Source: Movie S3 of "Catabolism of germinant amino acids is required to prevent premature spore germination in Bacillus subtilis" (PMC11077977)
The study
The authors ask how metabolism of amino acids that can also act as germinants, such as alanine, affects spore formation and spore stability in B. subtilis. They compare strains with and without alanine dehydrogenase (Ald) and with and without germinant receptors.

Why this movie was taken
It shows a strain lacking the germinant receptor GerA, which responds to alanine or valine; Ald is present (the caption says only "Ger–"; the genotype is taken from the text). It belongs to a set of four movies: wild type, Ald–, Ger– and Ger– Ald–. Cells were grown 24 h in S7 50 minimal medium, loaded into a CellASIC microfluidic plate and kept in their own culture supernatant, which flowed for the first 8 h. Single-panel phase contrast, no fluorescent marker: mature, dehydrated spores look bright; spores with higher water content look dark. Methods: one image every 5 min for 56 h; the interval and span of this file are not confirmed. No clock or scale bar is visible in the frames supplied.

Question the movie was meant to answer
What happens over time to the sporulating cells and to the brightness of their spores in this strain?

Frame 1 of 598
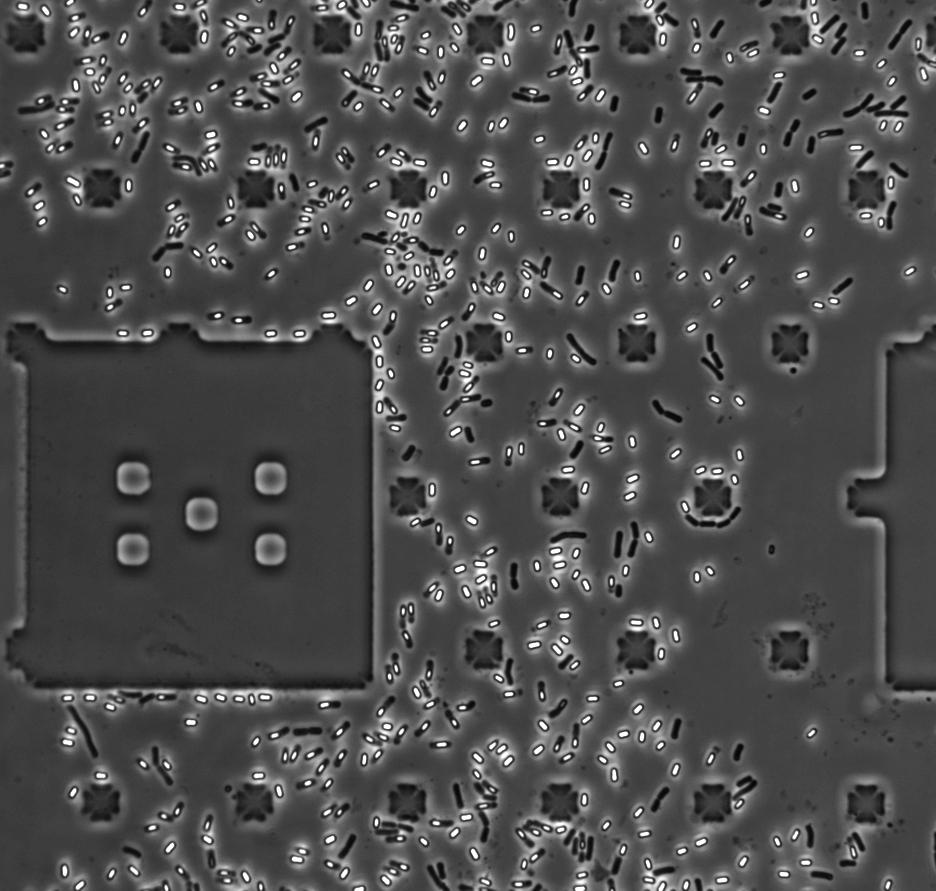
This is a starved *B. subtilis* population partway through sporulation, and its cells are out of step with one another. From other work, a starving cell activates Spo0A and divides asymmetrically. The mother cell then engulfs the forespore, builds cortex and coat around it and supplies it with calcium-dipicolinic acid. As the spore core loses water its refractive index rises, so it turns phase-bright, and the mother cell finally lyses to release it.

Several of these stages coexist here. Many spores are already bright and look free of any mother cell, scattered or lodged against the chamber's pillars and walls. Other bright forespores still sit inside dark mother cells, often toward one pole. Dark rods with no bright spore may be at earlier stages or may never sporulate; one frame cannot separate these.

Alanine can be both nutrient and germination signal: Ald deaminates L-alanine to pyruvate, whereas GerA senses it and triggers release of dipicolinic acid, core hydration and loss of brightness. This strain keeps Ald but lacks GerA, so the experiment asks whether forespores mature, and spores stay dehydrated, when that receptor cannot respond to alanine in their own spent medium. Brightness reports hydration, not viability, and any later darkening would need a cause other than GerA.

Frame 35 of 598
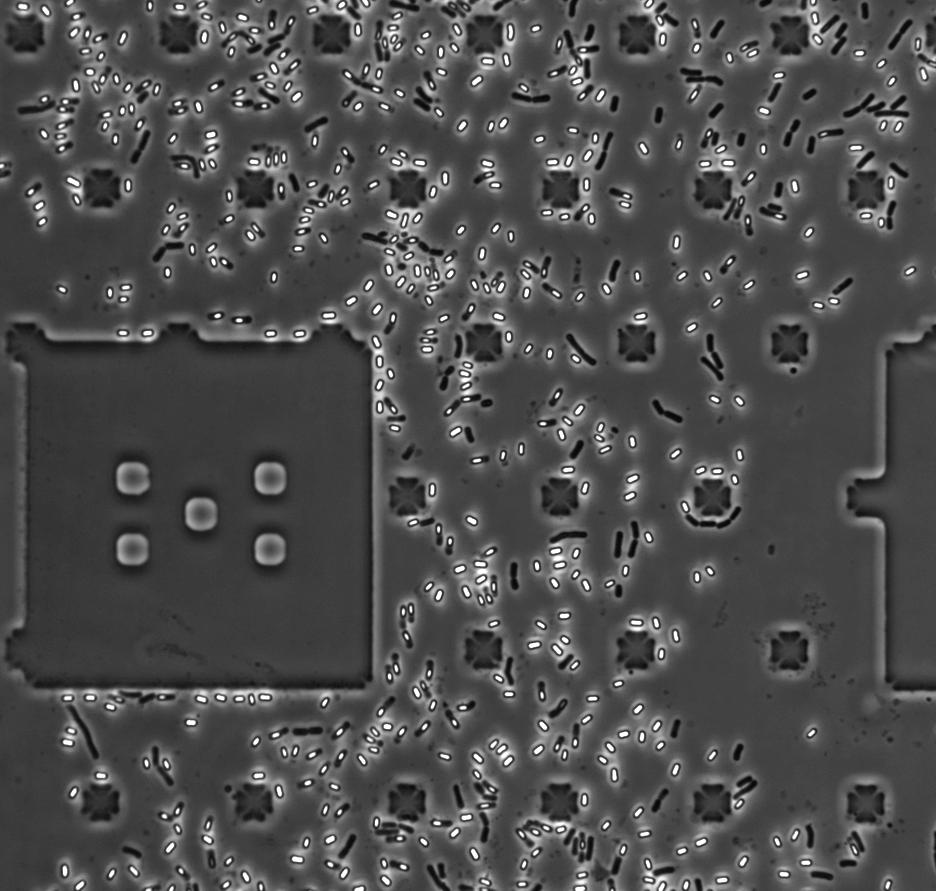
Mother cells are finishing sporulation at both of its last steps, drying their forespores and then lysing. Among the upper pillars, forespores that were dull at the start, still inside dark mother cells, grow brighter; this shows core dehydration in progress without GerA. Above the large block, a bright spore loses the dark remnant of its mother cell and swings upright, and a neighbour beside it also comes free. Programmed lysis, which in *B. subtilis* depends on cell-wall hydrolases, probably frees them. Release is frequent, on the order of ten or more spores an hour in this field at 5 min per frame, but asynchronous.

A dark rod with no visible spore, among the pillars, fades late to a broken ghost. It has lost its dense cytoplasm, though the cause is unclear. Beside an upper pillar, one short, stubby dark cell, little longer than a spore, stays the same length until the last few frames and then begins to lengthen. It may be resuming growth, but it was dark from the start, so its origin was not filmed.

Free spores stay bright with no widespread darkening. That fits the loss of GerA, but this strain alone cannot show that the missing receptor is the reason.

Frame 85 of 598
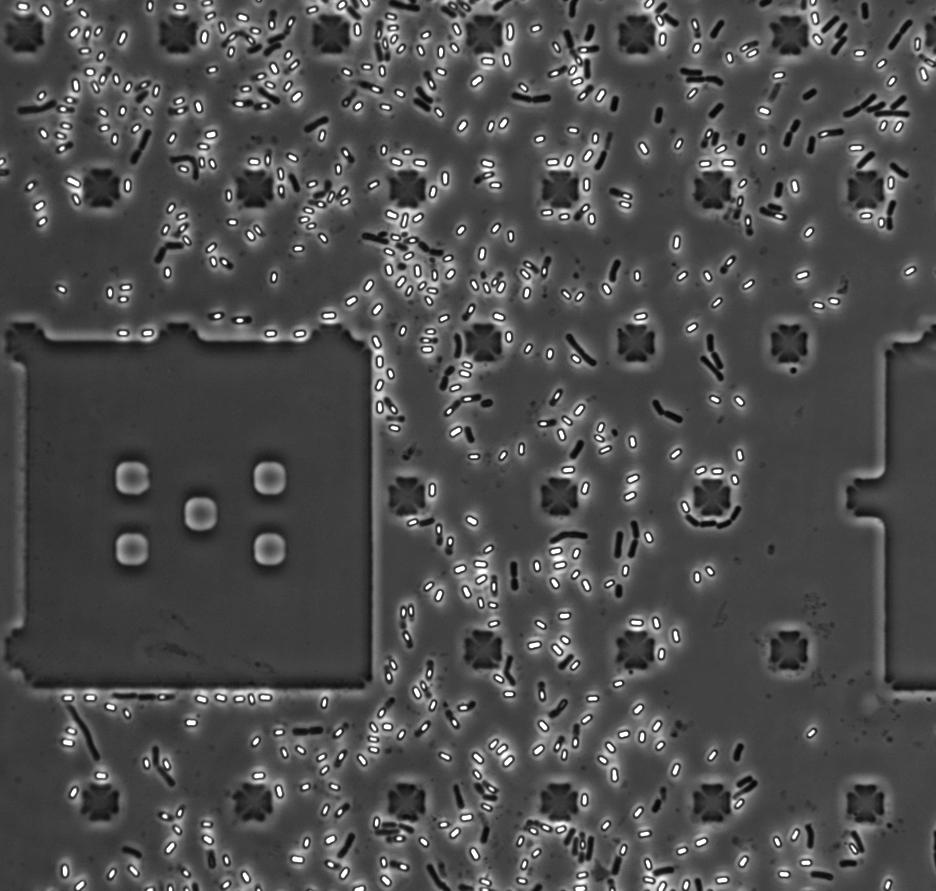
Mother-cell lysis continues almost as fast as before, and one cell in this starved population is growing. Spores keep coming free across the upper and lower groups, roughly ten an hour at 5 min per frame. In the open area beside the large block, one forespore's mother cell loses its dark ends, leaving a spore that is still bright. The two spore-bearing mother cells above the block stay intact throughout, so a bright, apparently mature forespore does not mean release is imminent.

Beside an upper pillar, the stubby dark cell lengthens steadily to about twice its starting length, then pinches and bends near its middle, as a dividing cell does. A dense rod lying a cell's length away does not lengthen, so the change is real growth of one cell. The supernatant, plus whatever lysing neighbours leak, probably feeds it. Doubling in under 5 h is slow for *B. subtilis*.

Spore-less rods also die. One beyond the upper pillars collapses late into a pale ghost, and another, below the pillars, breaks into faint debris. Phase contrast cannot identify the cause.

Free spores stay bright, so their cores remain dehydrated even as neighbours lyse and presumably leak amino acids into the moving medium.

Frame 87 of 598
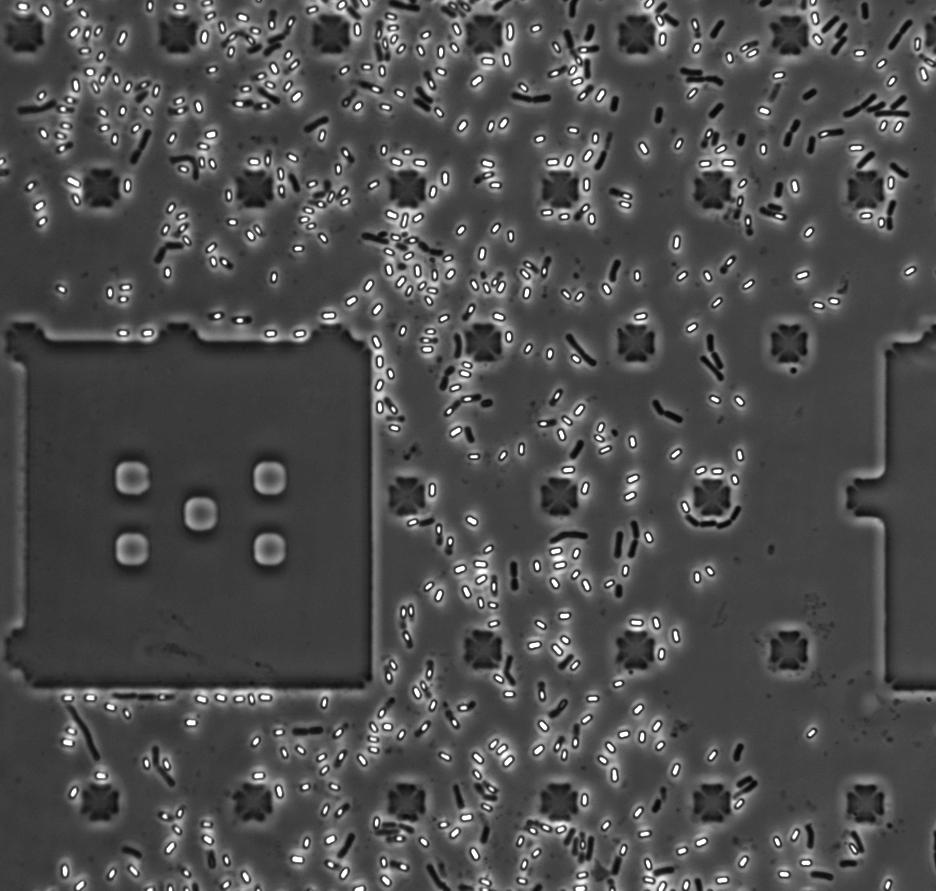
One cell completes a division while the rest of the population stays still, over about 10 min if the stated 5 min interval applies. Beside an upper pillar, the two halves of the cell that had doubled its length swing further apart at their shared constriction and now lie at a sharp angle. Two sister cells hinging at a new septum explain this better than one rod bending. At least one cell is therefore cycling on spent medium.

Elsewhere the two mother cells above the large block still hold their bright forespores, and I see no clear new collapse or release. Lysis is intermittent, with quiet gaps between individual deaths, as expected if each cell reaches it on its own schedule.

The stillness does carry some information about the spores. In other work, a *B. subtilis* spore that commits to germination waits for a variable lag, then releases its dipicolinic acid and hydrates within minutes, so even this short window could catch one darkening. I see no clear case among the free spores. Slow water uptake would not show over so short a time, and a spore that stays bright is not necessarily viable.

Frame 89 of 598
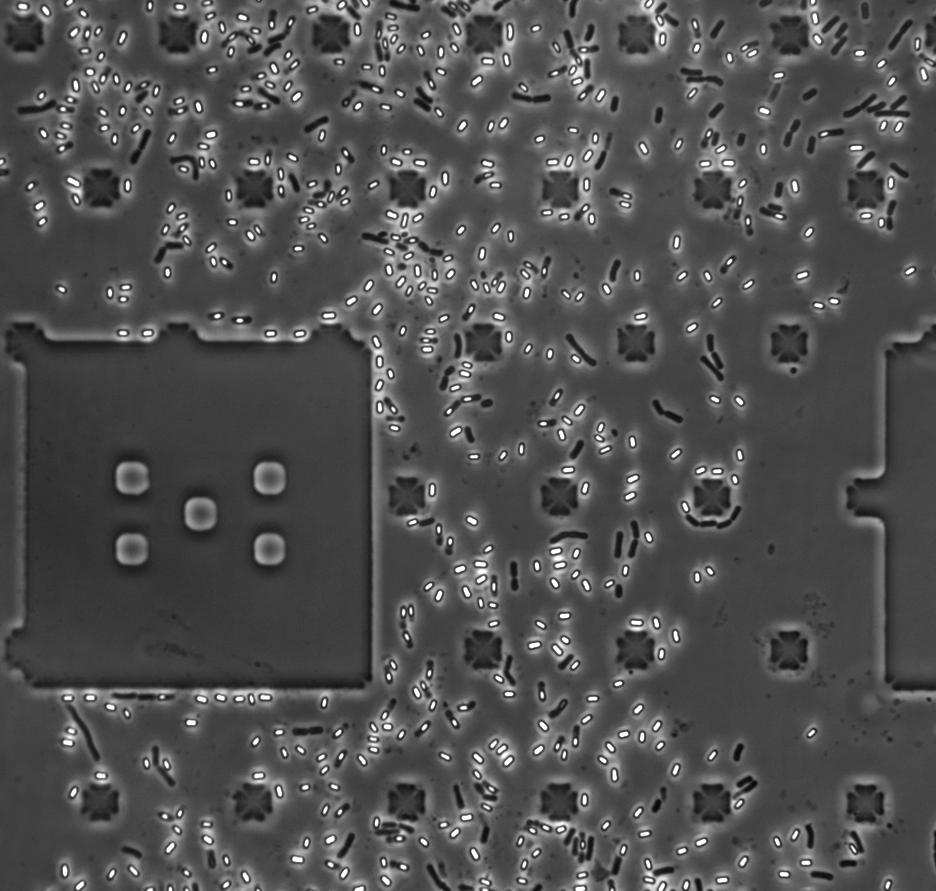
The population stays in its quiet phase: over these two steps I see no clear mother-cell lysis, new ghost, growth or spore darkening. The two mother cells above the large block still enclose bright forespores.

One standing feature shows how this dying proceeds. Beside an upper pillar, a pale, low-density cell lies end to end with a dark rod, and both look the same throughout. If they are sister cells in a chain, the pale one has probably lost its cytoplasm while its neighbour keeps a dense interior, so death is decided cell by cell even where the medium is shared. The pale cell's persistence suggests that its wall is outlasting its contents, with slower breakdown to follow, though phase contrast cannot confirm that it has lysed.

The free spores remain dehydrated, extending the earlier quiet window without yet testing their long-term stability.

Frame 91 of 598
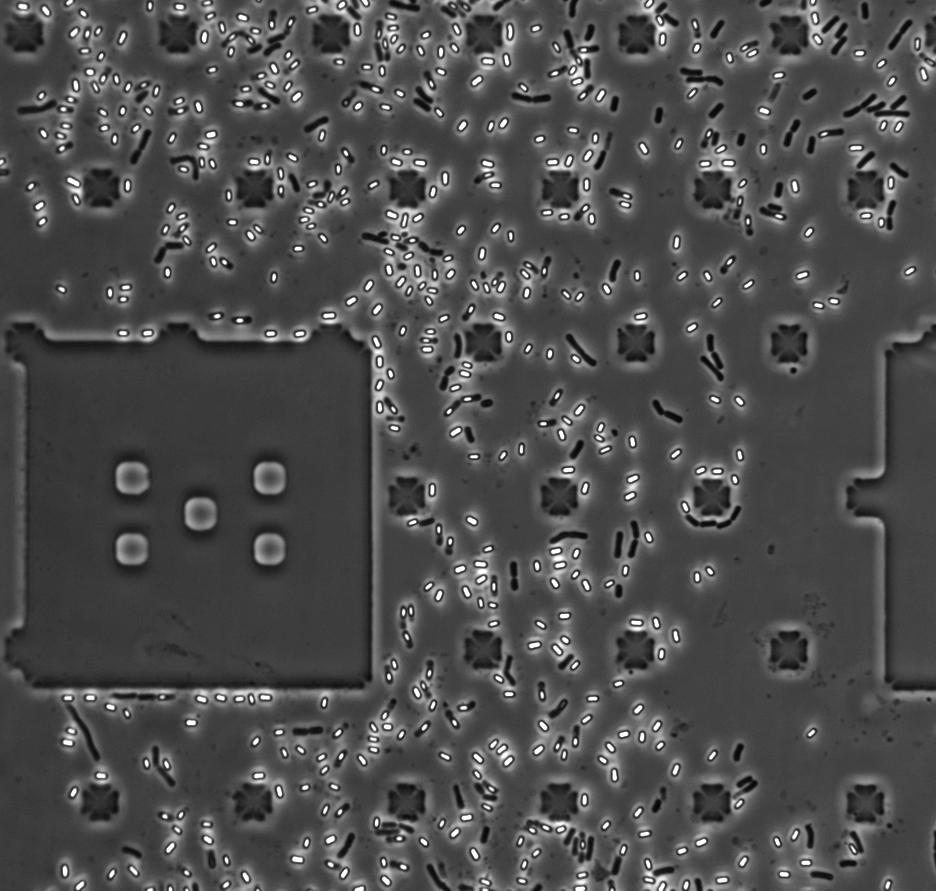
The population stays in its quiet phase. Over these two steps I see no clear mother-cell lysis, new ghost, growth or spore darkening. The two mother cells above the large block and several among the central pillars still hold bright forespores, so core dehydration and mother-cell lysis remain separated in time. These mother cells may be waiting for wall breakdown to reach a critical point, or they may have stalled. Brightness cannot tell these apart, because it reports the state of the forespore core and not that of the surrounding wall.

The pale cell beside the upper pillar still lies against its dense neighbour with no visible further loss, consistent with a wall that degrades much more slowly than cytoplasm is lost. Free spores keep their brightness, so their cores remain dehydrated. This adds only a little time to the quiet window and does not yet test their long-term stability.

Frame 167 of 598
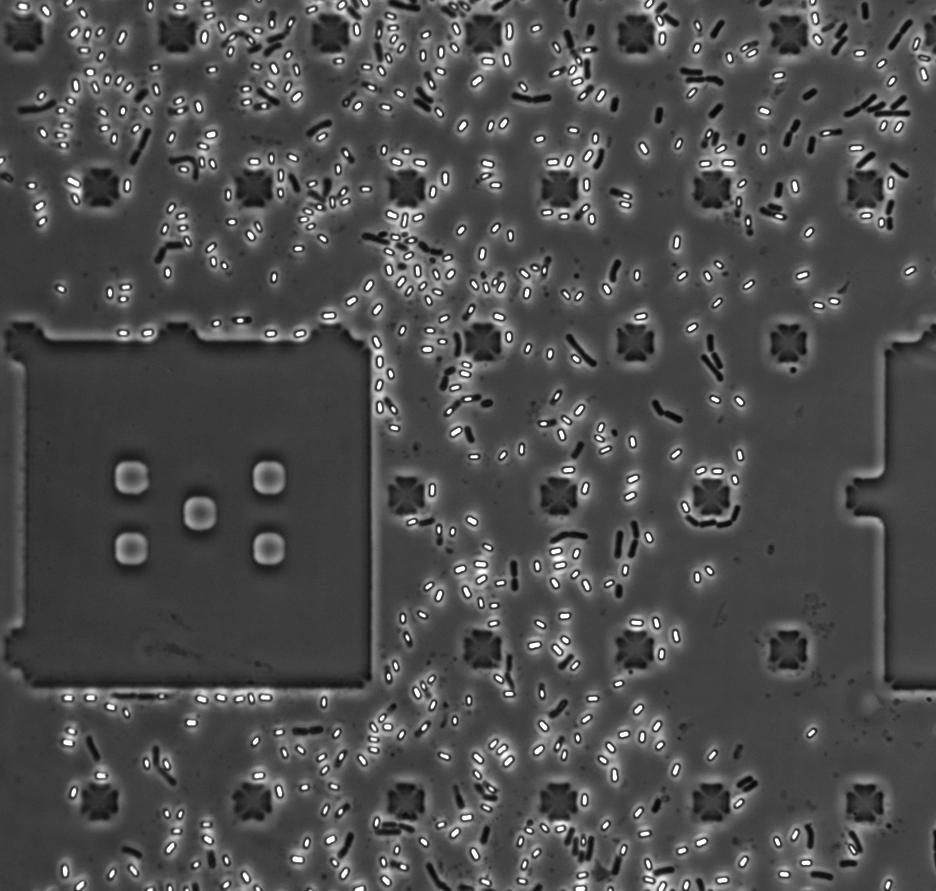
Spore release continues more slowly, at roughly five an hour if the 5 min timing holds, while the newly divided cell pair keeps growing. Beside the upper pillar each sister lengthens from spore-like stubbiness to well over one and a half times its length, pushing the neighbouring spore aside. The arrested rod next to them barely changes, so growth is confined to this lineage. It is slower than its parent's; supernatant flow would have stopped early in this interval, so dwindling nutrients are a plausible cause.

One of the two mother cells above the large block has lost its dark body, leaving its spore bright, while its neighbour still holds on. Several mother cells beside the block's lower corner free bright spores too. Below the block, one half of a long dark chain pales and disappears while the other half stays dense, which supports death by separate compartments, probably sisters divided by a septum. The pale cell beside the upper pillar is gone, by wall breakdown or washing away.

Near the edge of the field, one mother cell releases a spore that is only grey. Its forespore was already dull, so it probably never dehydrated fully. The other spores I could follow stay bright.

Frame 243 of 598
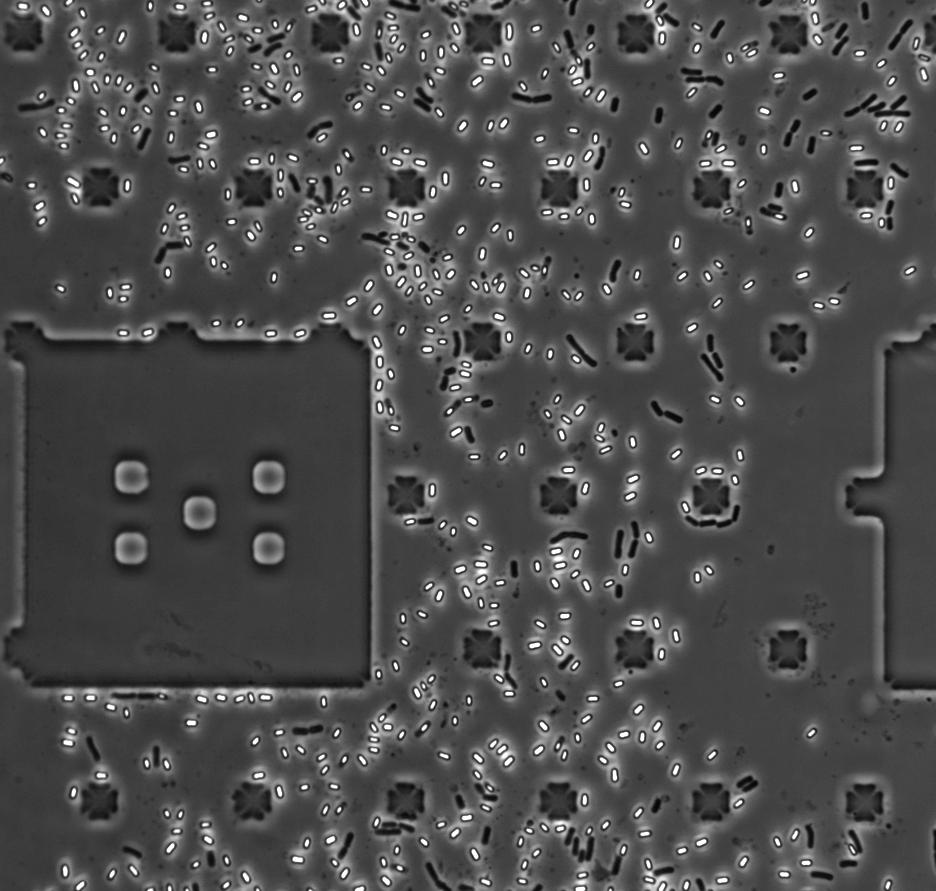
The growing lineage reaches a third generation while mother cells and spore-less rods around it still die singly. Beside the upper pillar, one sister divides after mid-interval into two short cells that hinge apart; the other keeps lengthening. That sister took roughly 11 h to double, against under 5 h for its parent if the 5 min timing holds, so growth is slowing, perhaps because the medium is no longer being replaced.

The second mother cell above the large block has now lost its dark body and freed a bright spore. It was waiting rather than stalled, having held a bright forespore since the first frame, about 17 h. A mother cell in the open area between the central pillars also releases its spore.

Just above a central pillar, a dark rod stays dense at first, then pales and crumbles to faint specks. Contents apparently go first and the envelope afterwards, probably through autolysins. Below the block, an end-to-end pair loses one member while the other stays dense, strengthening the case for compartment-by-compartment death.

The grey spore near the field edge fades a little further, suggesting slow water uptake. I see no sudden darkening elsewhere, so leaked nutrients have not visibly triggered germination without GerA; low leakage could explain that too.

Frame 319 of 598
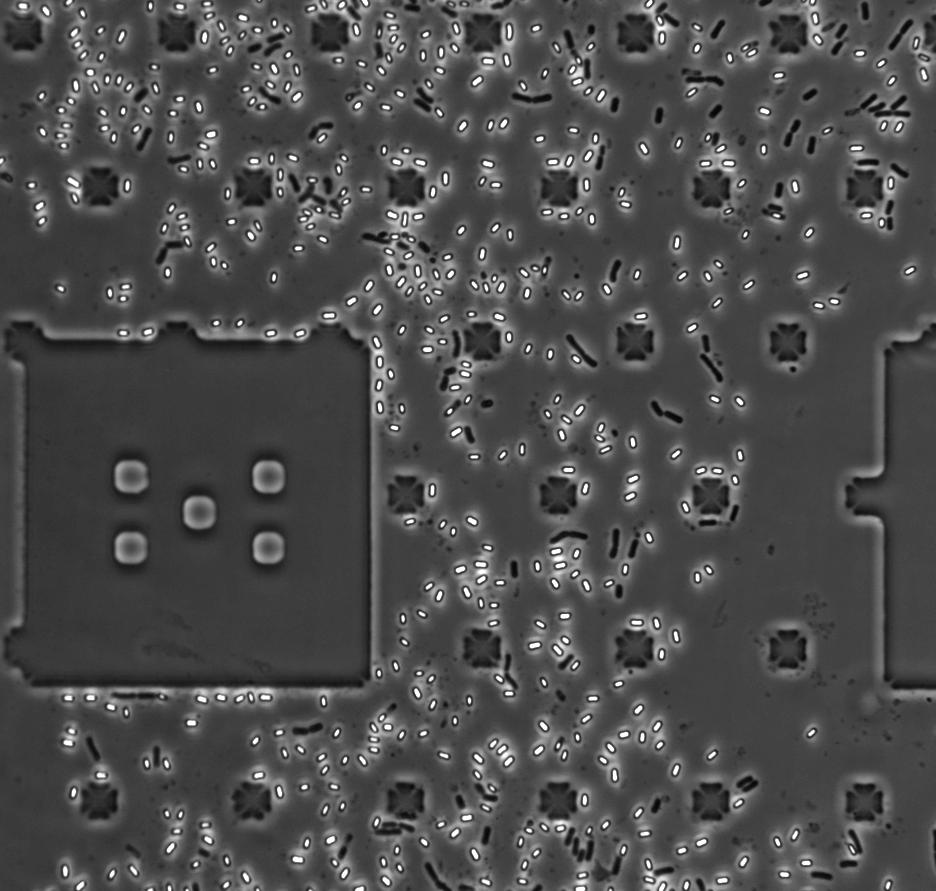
Dying continues one compartment at a time and yields a few more spores, but beside the upper pillar the growing lineage divides again. Its longer member splits in two early in the interval, giving four descendants of the one stubby cell. Three lengthen slowly; the one farthest from the block does not, so siblings in the same medium already differ.

A three-member cluster right of the central pillars loses one member, leaving specks beside two dense cells. The chain hugging a pillar farther along loses its end cell early and then an inner cell late, while two members stay dense. Cell-intrinsic differences, perhaps in energy state or autolysin control, probably set the timing.

Beside the block, a mother cell breaks into specks early and its bright spore shifts aside; others near the upper pillars free bright spores late. Release is down to one or two an hour at 5 min per frame. Debris stays near the dead cells, consistent with little flow.

I see no sudden spore darkening, even where growing cells touch spores. Persistent brightness beside lysing and growing cells is consistent with missing GerA, though it does not show that enough alanine was present to test it.

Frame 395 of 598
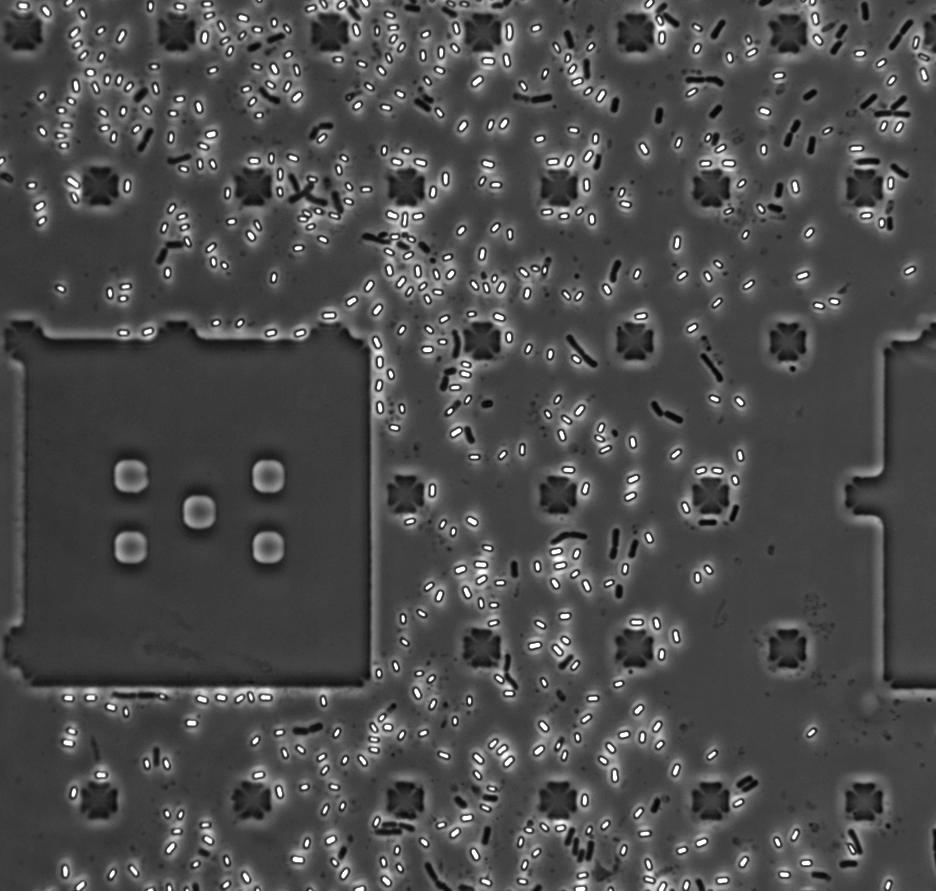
Growth and death now meet inside one lineage. Beside the upper pillar, the descendant that had stopped lengthening shrinks, pales and leaves a small dark remnant by mid-interval, while its sister grows on to about one and a half times its length and the other two descendants also elongate. Recent growth therefore does not protect a cell from lysis, and a sister's survival shows that the medium alone does not decide it.

Among arrested rods, the upper cell of an end-to-end pair right of the central pillars shrinks and breaks up from mid-interval, leaving only specks, while its partner stays dense. That breakdown spans a few hours if the 5 min timing holds, fitting gradual wall digestion after the cytoplasm is lost. Below the block, a dark rod pointing toward a pillar collapses late into a thin, pale ghost.

Spore release is rare but not over. Near the upper pillars, two mother cells that had waited since the start lose their last dark remnants and their bright spores swing free. These late releases extend the range of waiting times to nearly 30 h.

I see no sudden spore darkening, even beside dead cells. Without GerA, the cores remain dehydrated late into starvation.

